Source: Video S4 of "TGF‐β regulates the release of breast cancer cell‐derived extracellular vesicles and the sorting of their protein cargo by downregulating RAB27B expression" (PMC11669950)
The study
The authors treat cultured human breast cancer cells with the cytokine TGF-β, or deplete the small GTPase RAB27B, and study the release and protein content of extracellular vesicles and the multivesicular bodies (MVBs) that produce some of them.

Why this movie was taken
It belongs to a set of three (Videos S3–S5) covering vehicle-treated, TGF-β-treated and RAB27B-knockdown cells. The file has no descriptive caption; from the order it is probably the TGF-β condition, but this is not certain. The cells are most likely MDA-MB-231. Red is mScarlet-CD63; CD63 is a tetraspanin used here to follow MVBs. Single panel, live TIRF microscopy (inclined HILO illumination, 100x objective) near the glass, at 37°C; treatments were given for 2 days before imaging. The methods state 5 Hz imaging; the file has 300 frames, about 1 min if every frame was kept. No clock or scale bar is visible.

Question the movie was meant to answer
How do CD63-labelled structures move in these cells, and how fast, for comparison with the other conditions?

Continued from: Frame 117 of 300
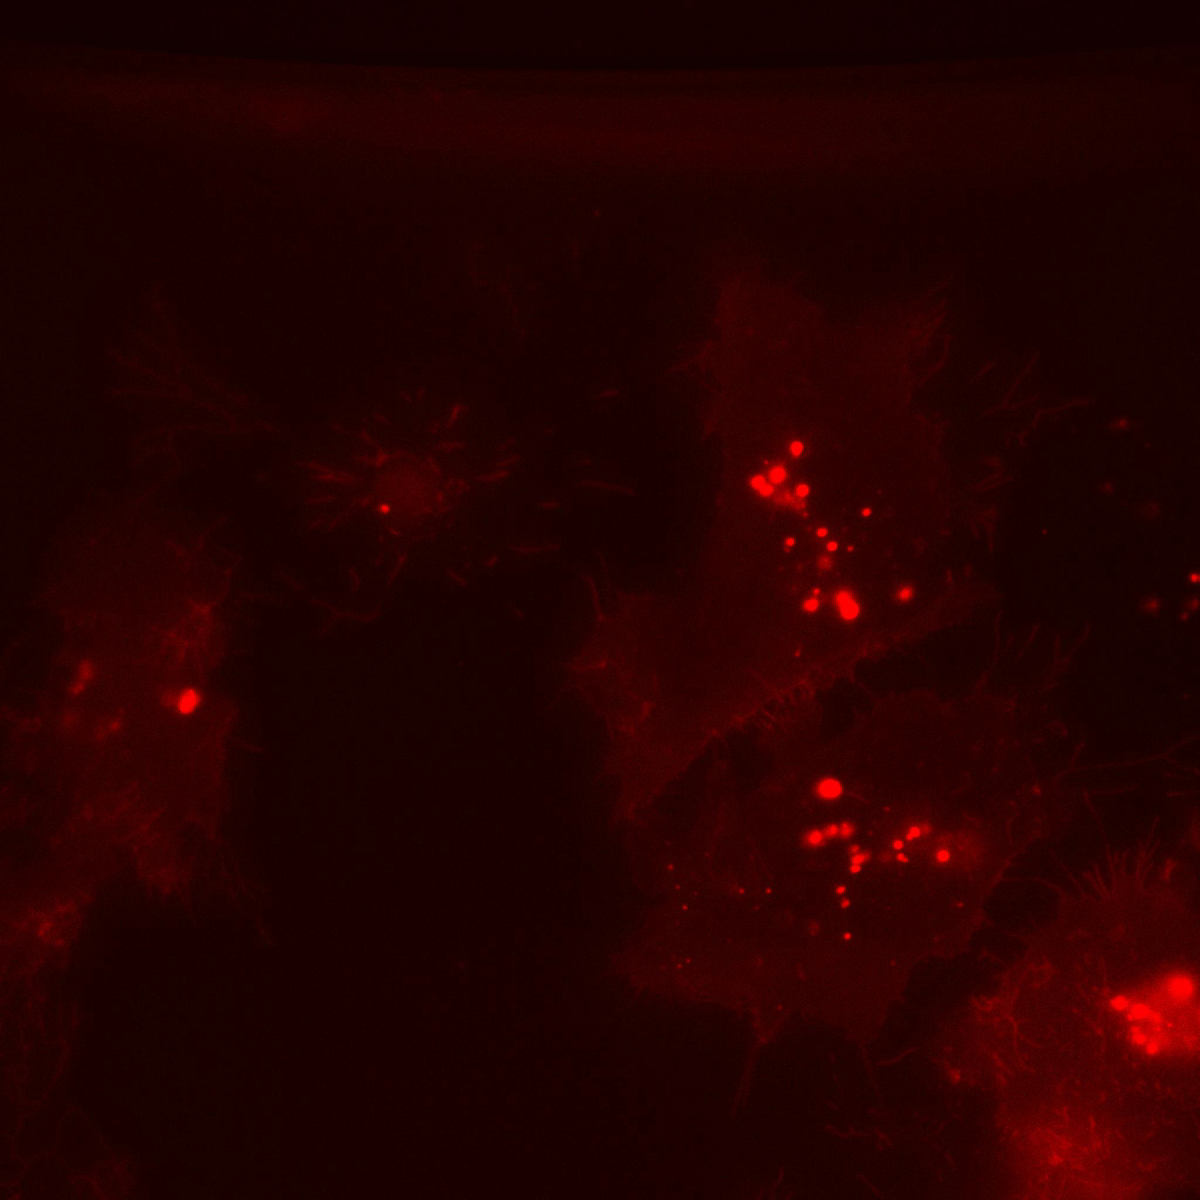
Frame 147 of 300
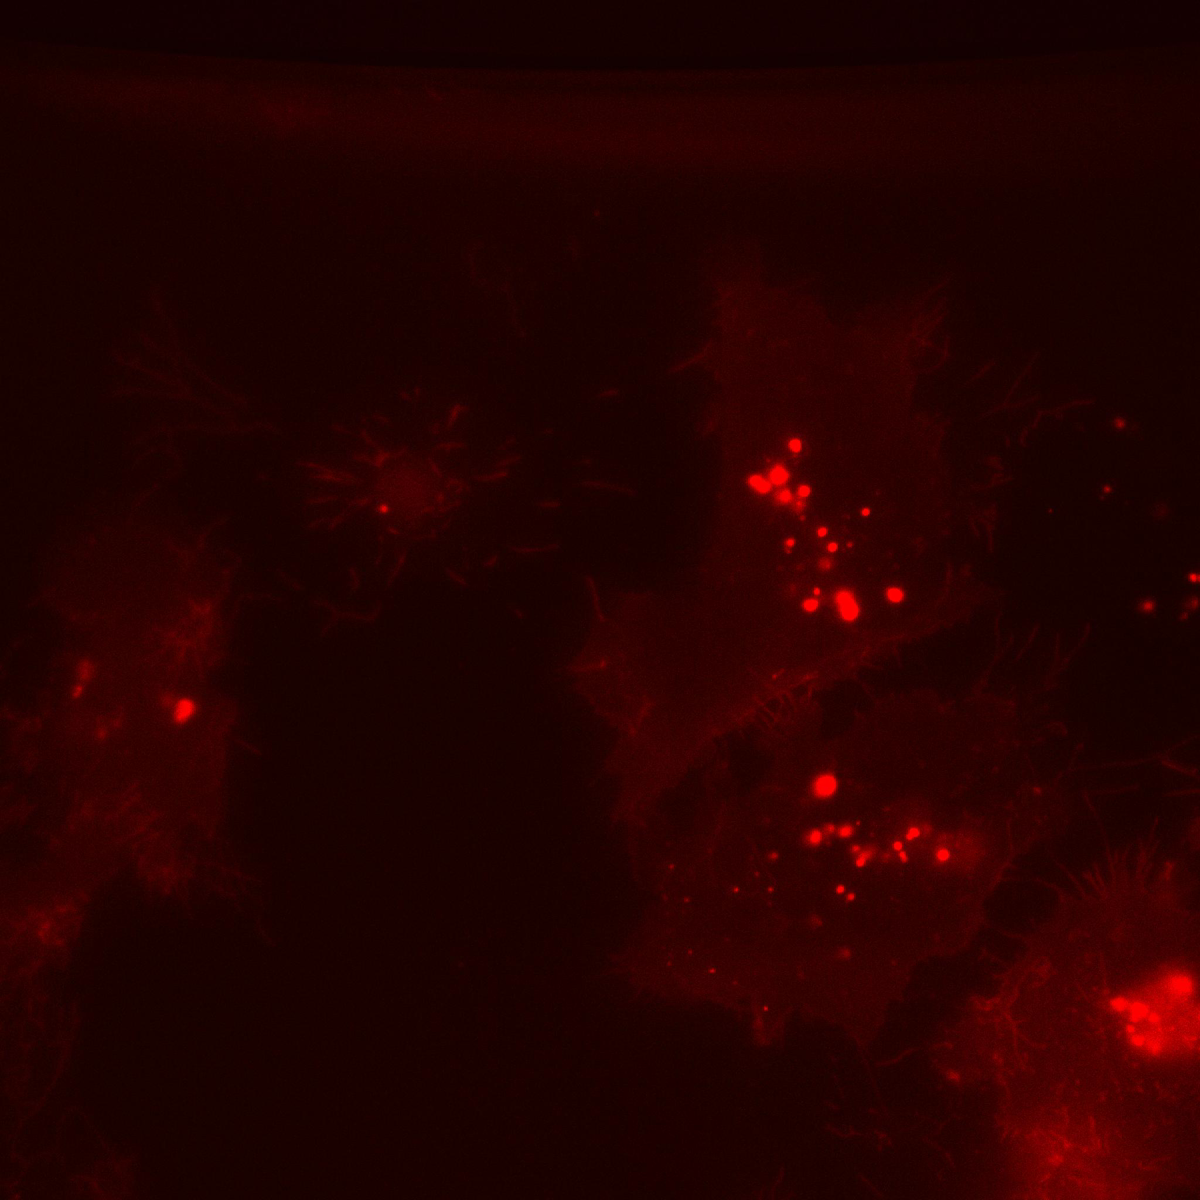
The lower central cell's largest CD63 body pulls its tubule back: the thread shortens from about one body diameter to a stub within about 1.5 s (at 5 Hz), and the body becomes rounder and eases back to its earlier position. This recoil supports tension along the tubule, lost when a motor detached or membrane flowed back.

The outermost punctum of the line finally makes a sustained outward move, creeping toward the margin for about 3 s after its earlier swings. This fits a tether letting go or outward motors prevailing. It then blurs, sharpens briefly and blurs again, but a hazy body stays at the same spot. Reversible blurring means that it is moving in depth, and it argues against release.

At the base of a marginal protrusion, a small carrier reappears and stays, probably the one that had been creeping outward and blurred out here about 2 s earlier. It may be held at the cortex.

In the upper cell, the isolated body reverses inward during the last 2 s, while the joined pair stays put. A hazy cluster member sharpens. In the right-hand neighbour some bodies sharpen while another dims, so individual depth changes explain this better than a focus shift.

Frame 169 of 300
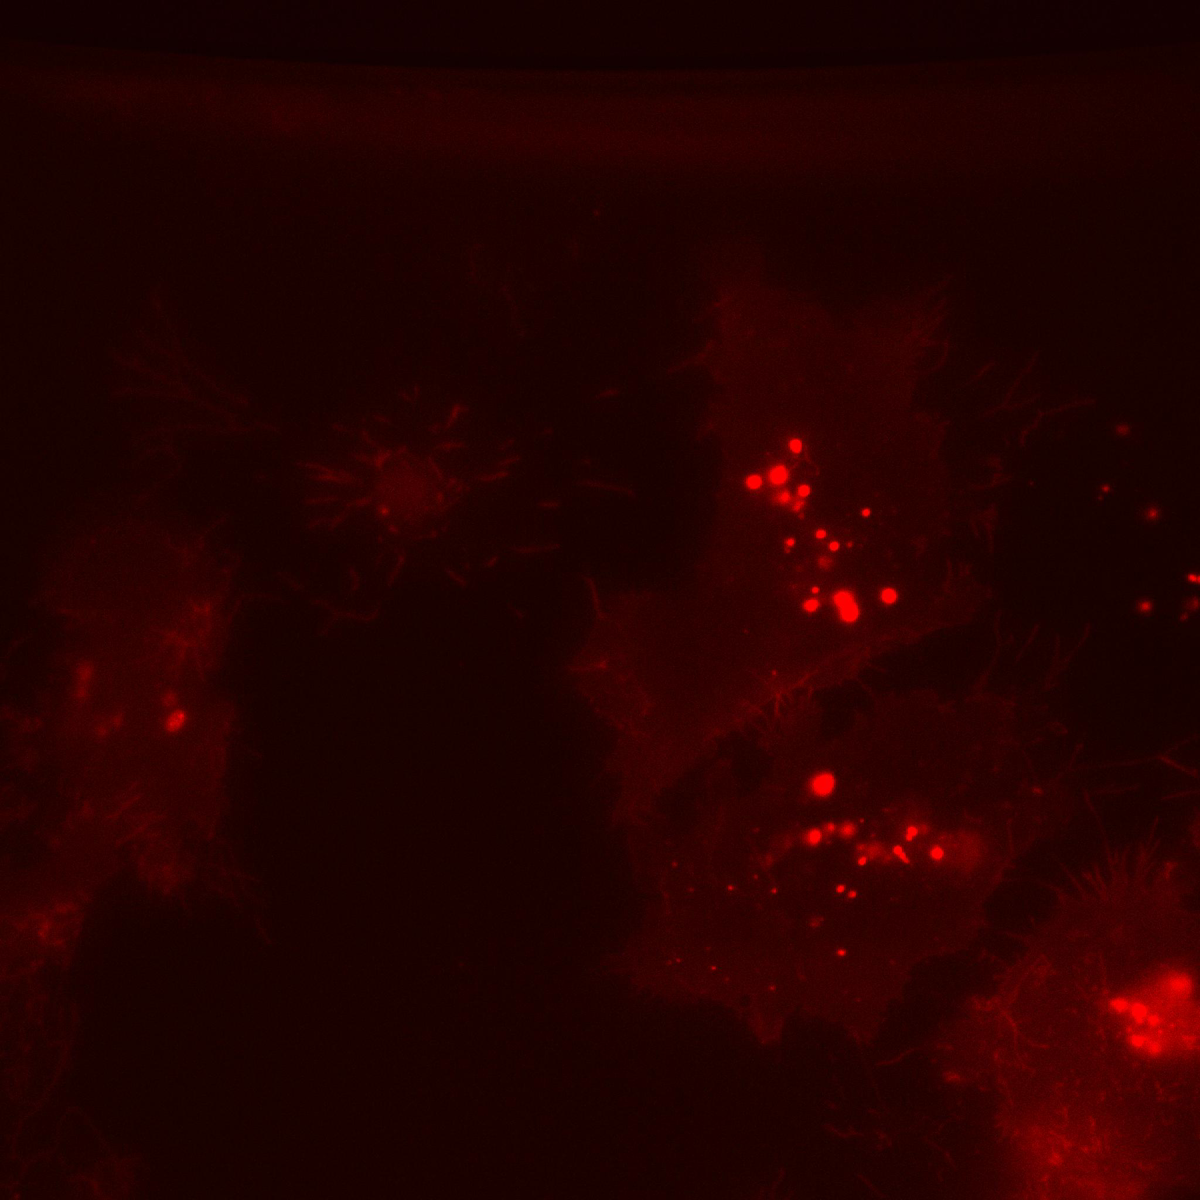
The cells keep their large CD63 compartments in place while small ones change depth and position individually over about 4 s (at 5 Hz). In the lower central cell, the outermost punctum that had blurred after its outward creep sharpens again at nearly the same spot, so it dipped away from the glass and returned; its hazy neighbour stays blurred. In the right-hand neighbour, one body sharpens as another softens, which also points to individual vertical movement.

The punctum at the base of the marginal protrusion slides inward by nearly one large-body diameter in the first second or so and then holds its new place. Its stay at the cortex was therefore brief, and it retreated rather than being released.

The upper cell extends another thin CD63 thread from its cluster. It arches out between the large bodies and curls into a loop, as a flexible tubule following a bent track might. An elongated cluster member loses its inner lobe and looks round, probably by rearrangement or a change in depth, and the isolated body creeps a little further inward, then pauses.

In the far-left cell, the brightest compartment retreats from the margin and stands clearer of its dim companion, which favours overlap over fusion.

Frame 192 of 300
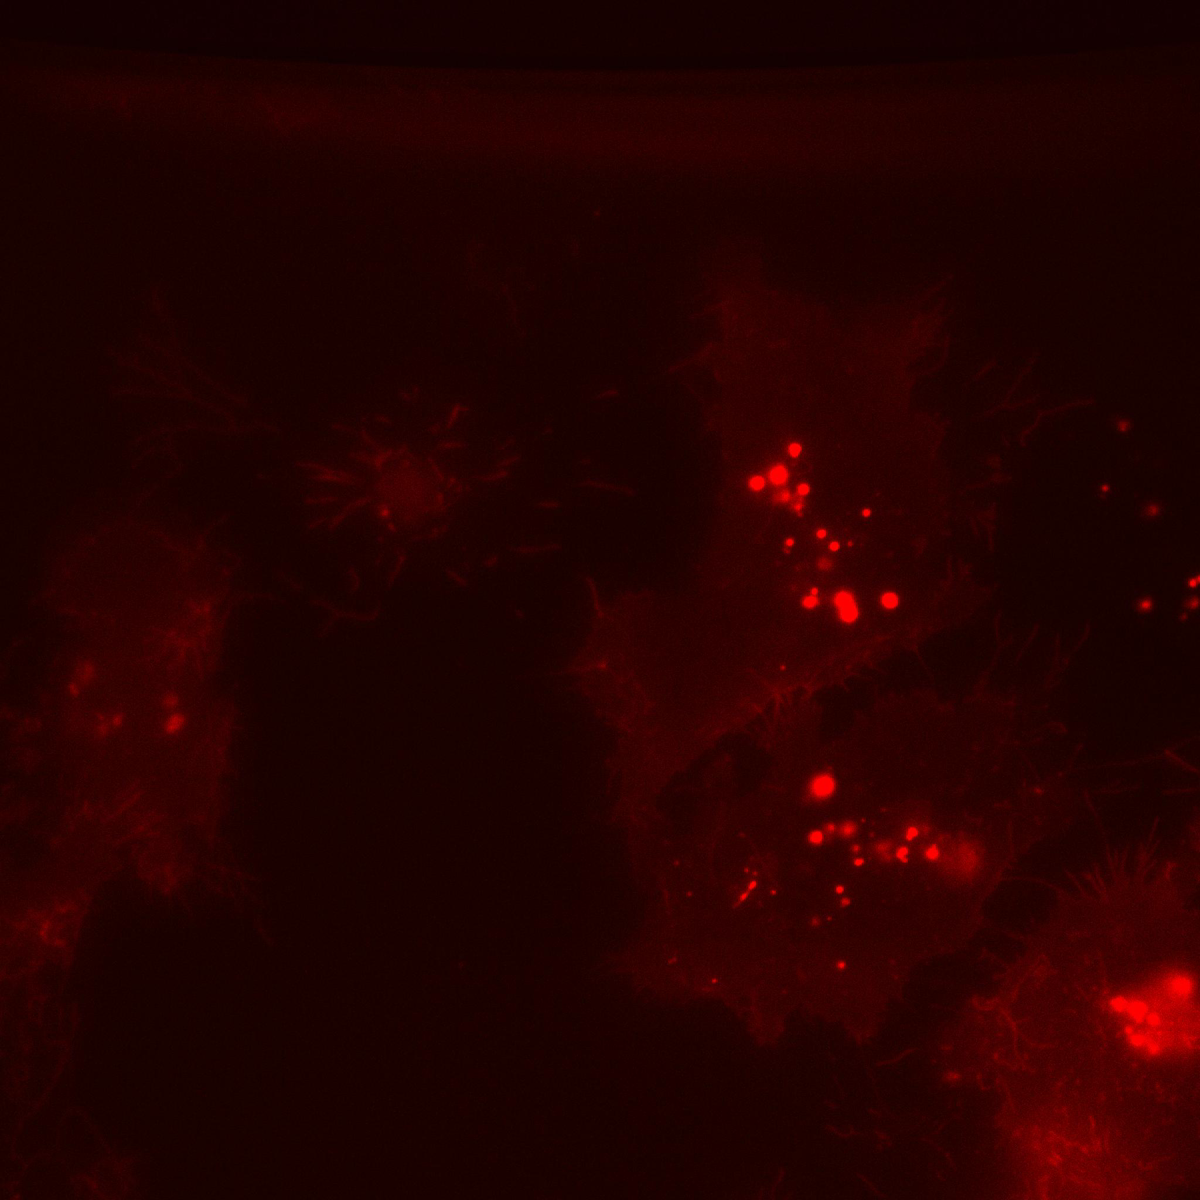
The lower central cell sends an elongated CD63 carrier out of the edge of its interior cluster into the peripheral zone. It begins as a dim smear beside a hazy cluster member, travels toward the margin mostly in the first 2 s or so (at 5 Hz), then slows and sharpens into a thin rod flanked by small puncta. Its shape persists as it slows, so motion blur does not explain it. A tubule drawn from a late endosome by kinesin along a microtubule is plausible, as seen in other cells, but a file of small vesicles on one track would look similar, and no membrane link to the cluster is resolved.

Nearer the margin, an isolated punctum creeps outward, dims, then brightens again. That reversible fading fits a change in depth rather than exocytosis. One member of the adjacent pair swings around its partner, suggesting a tether. The large bodies barely shift. In the far-left cell, the brightest compartment dims without obvious release.

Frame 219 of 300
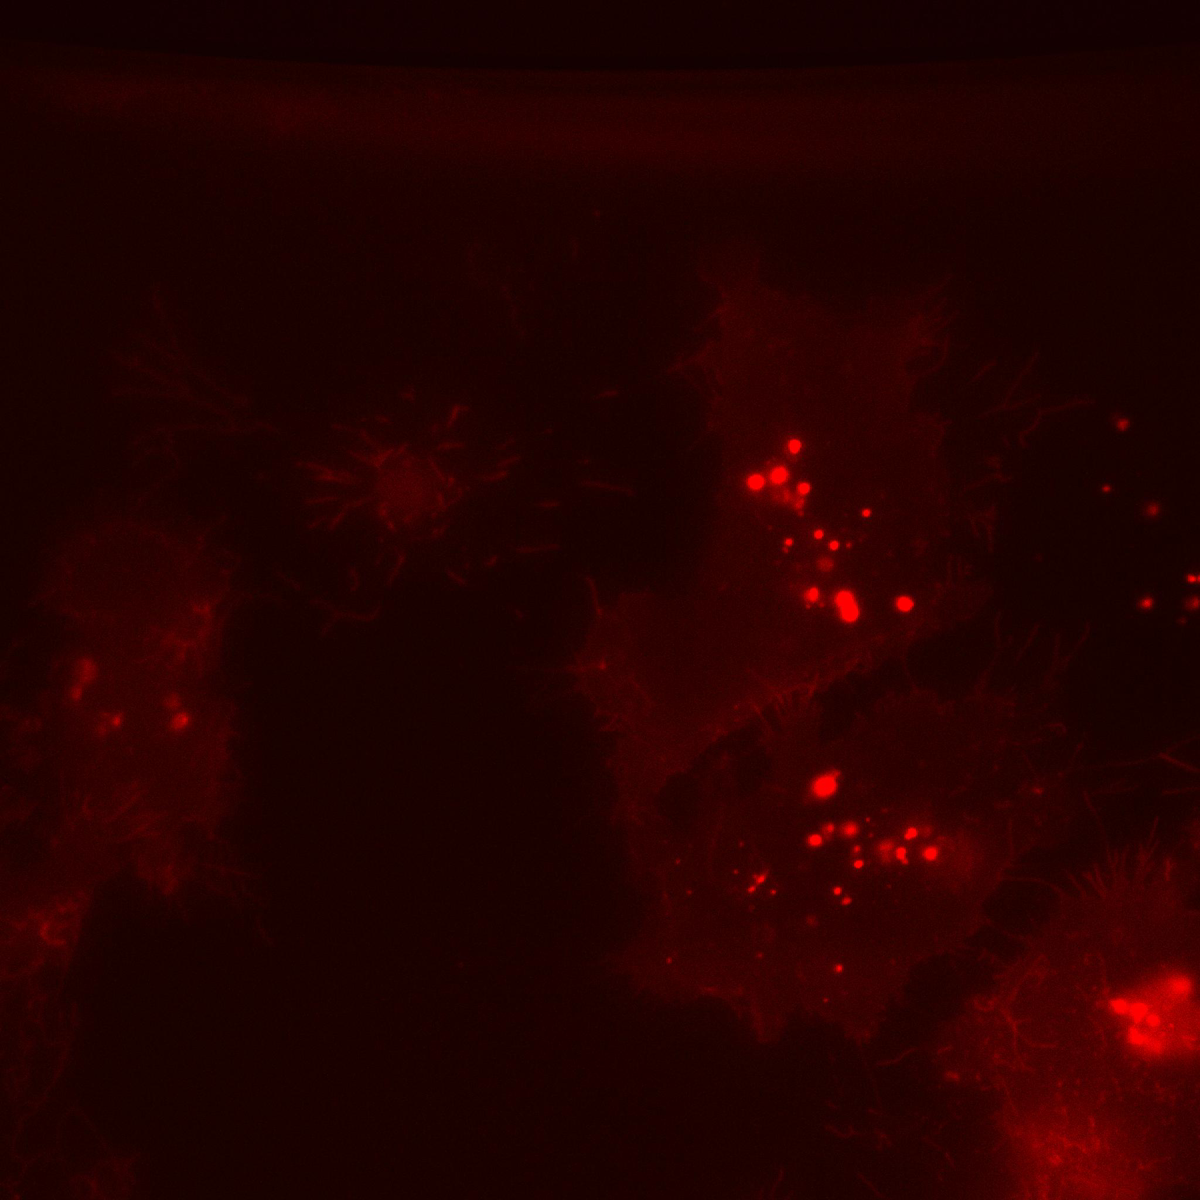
The rod-shaped CD63 carrier in the lower central cell shortens over about 5 s (at 5 Hz) and resolves into a few closely spaced swellings, without running further outward. This shifts the balance toward a file of small vesicles, as a tubule would more likely have stayed continuous. A tubule that beaded or retracted would look similar, though.

A faint punctum near the upper cell's lower edge makes one of the clearest inward runs, travelling for about 4 s until it reaches a compartment beside the joined pair. It then stays next to that compartment as a separate spot, so it docks or is held there without visibly fusing. Dynein-driven delivery would fit. The isolated large body nearby reverses again, moving toward the margin with a pause midway, while the joined pair stays put. Repeated reversals suggest kinesin and dynein taking turns, or slack in a tether.

In the lower cell, the hazy body at the end of the cluster fades gradually while its neighbours stay sharp, so it is probably rising out of the illuminated layer. The isolated punctum near the margin dims and recovers once more, again arguing against exocytosis. The largest body elongates and forms a small beak without travelling, perhaps the start of another tubule or a small attached carrier.

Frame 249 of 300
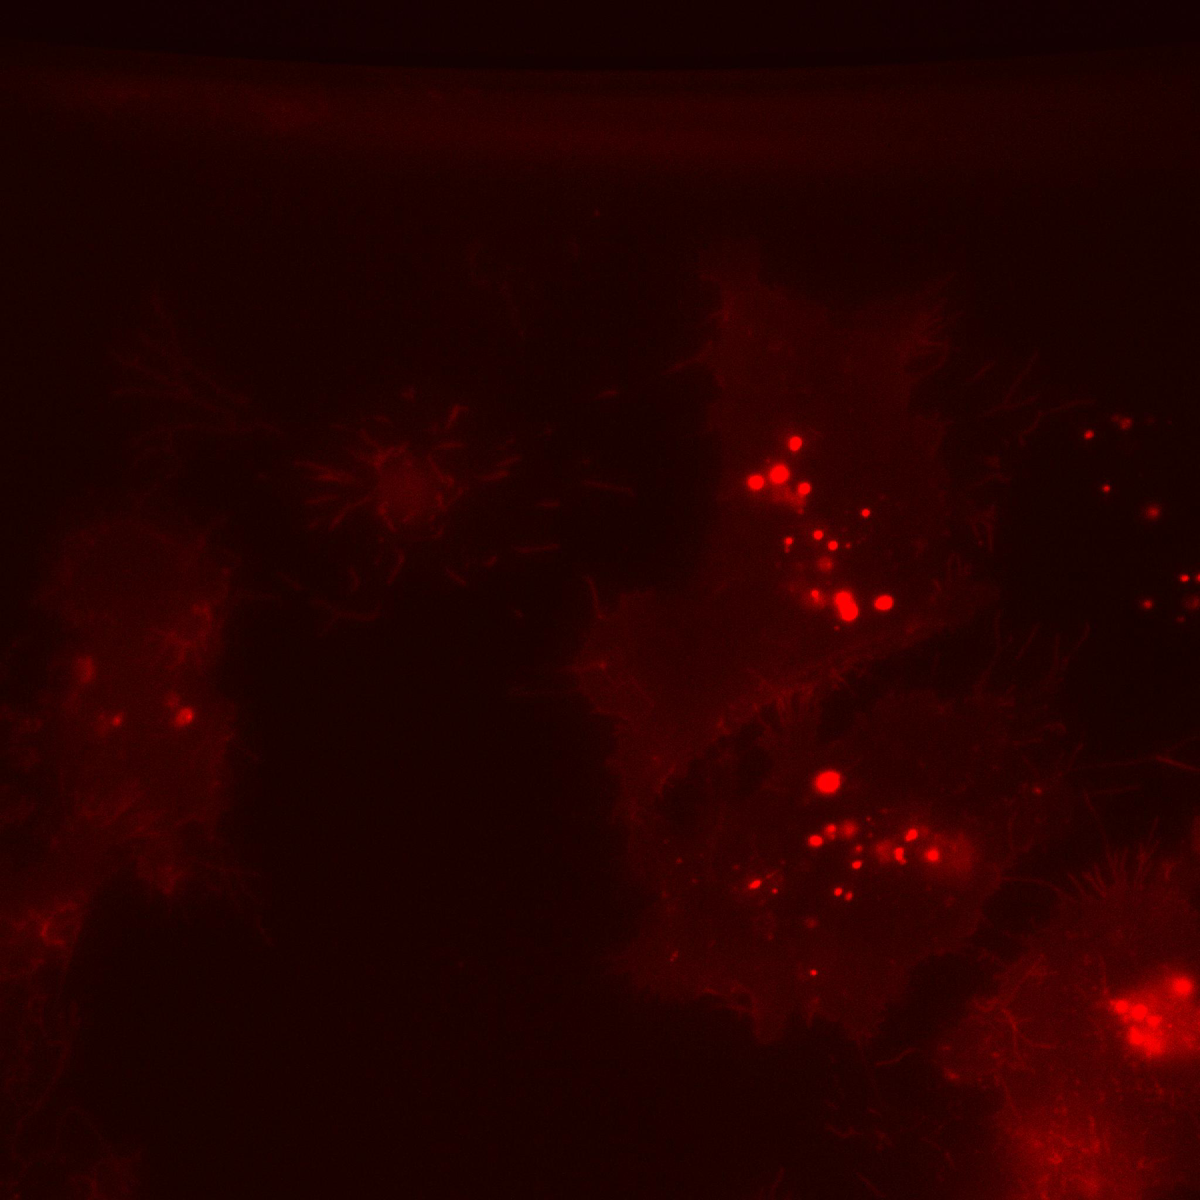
The cells keep their large CD63 compartments on short, reversible excursions while small carriers leave for the periphery. In the upper cell, the punctum docked beside a compartment near the joined pair detaches in the last 2 s or so (at 5 Hz) and moves outward. Its stay of several seconds was therefore a reversible contact, not fusion. The isolated body hardly moves at first and then creeps steadily inward over the last 4 s or so toward the joined pair, which holds still.

In the lower central cell, another small carrier sets out from beside the rod-and-puncta group toward the margin in the last second. The outermost isolated punctum blurs briefly, sharpens, pauses, then slides mainly along the margin, suggesting a curved peripheral microtubule or movement in cortical actin. The rod group becomes elongated again, even crossed, then compacts, so a remodelling tubule remains possible. The largest body rounds up while a faint thin thread extends from the side where its beak was, which favours tubulation over simple rotation.

In the right-hand neighbour, a small carrier appears beside a large body about halfway through and stays nearby; budding or arrival from deeper both fit. In the far-left cell, one member of a pair fades without evident release.

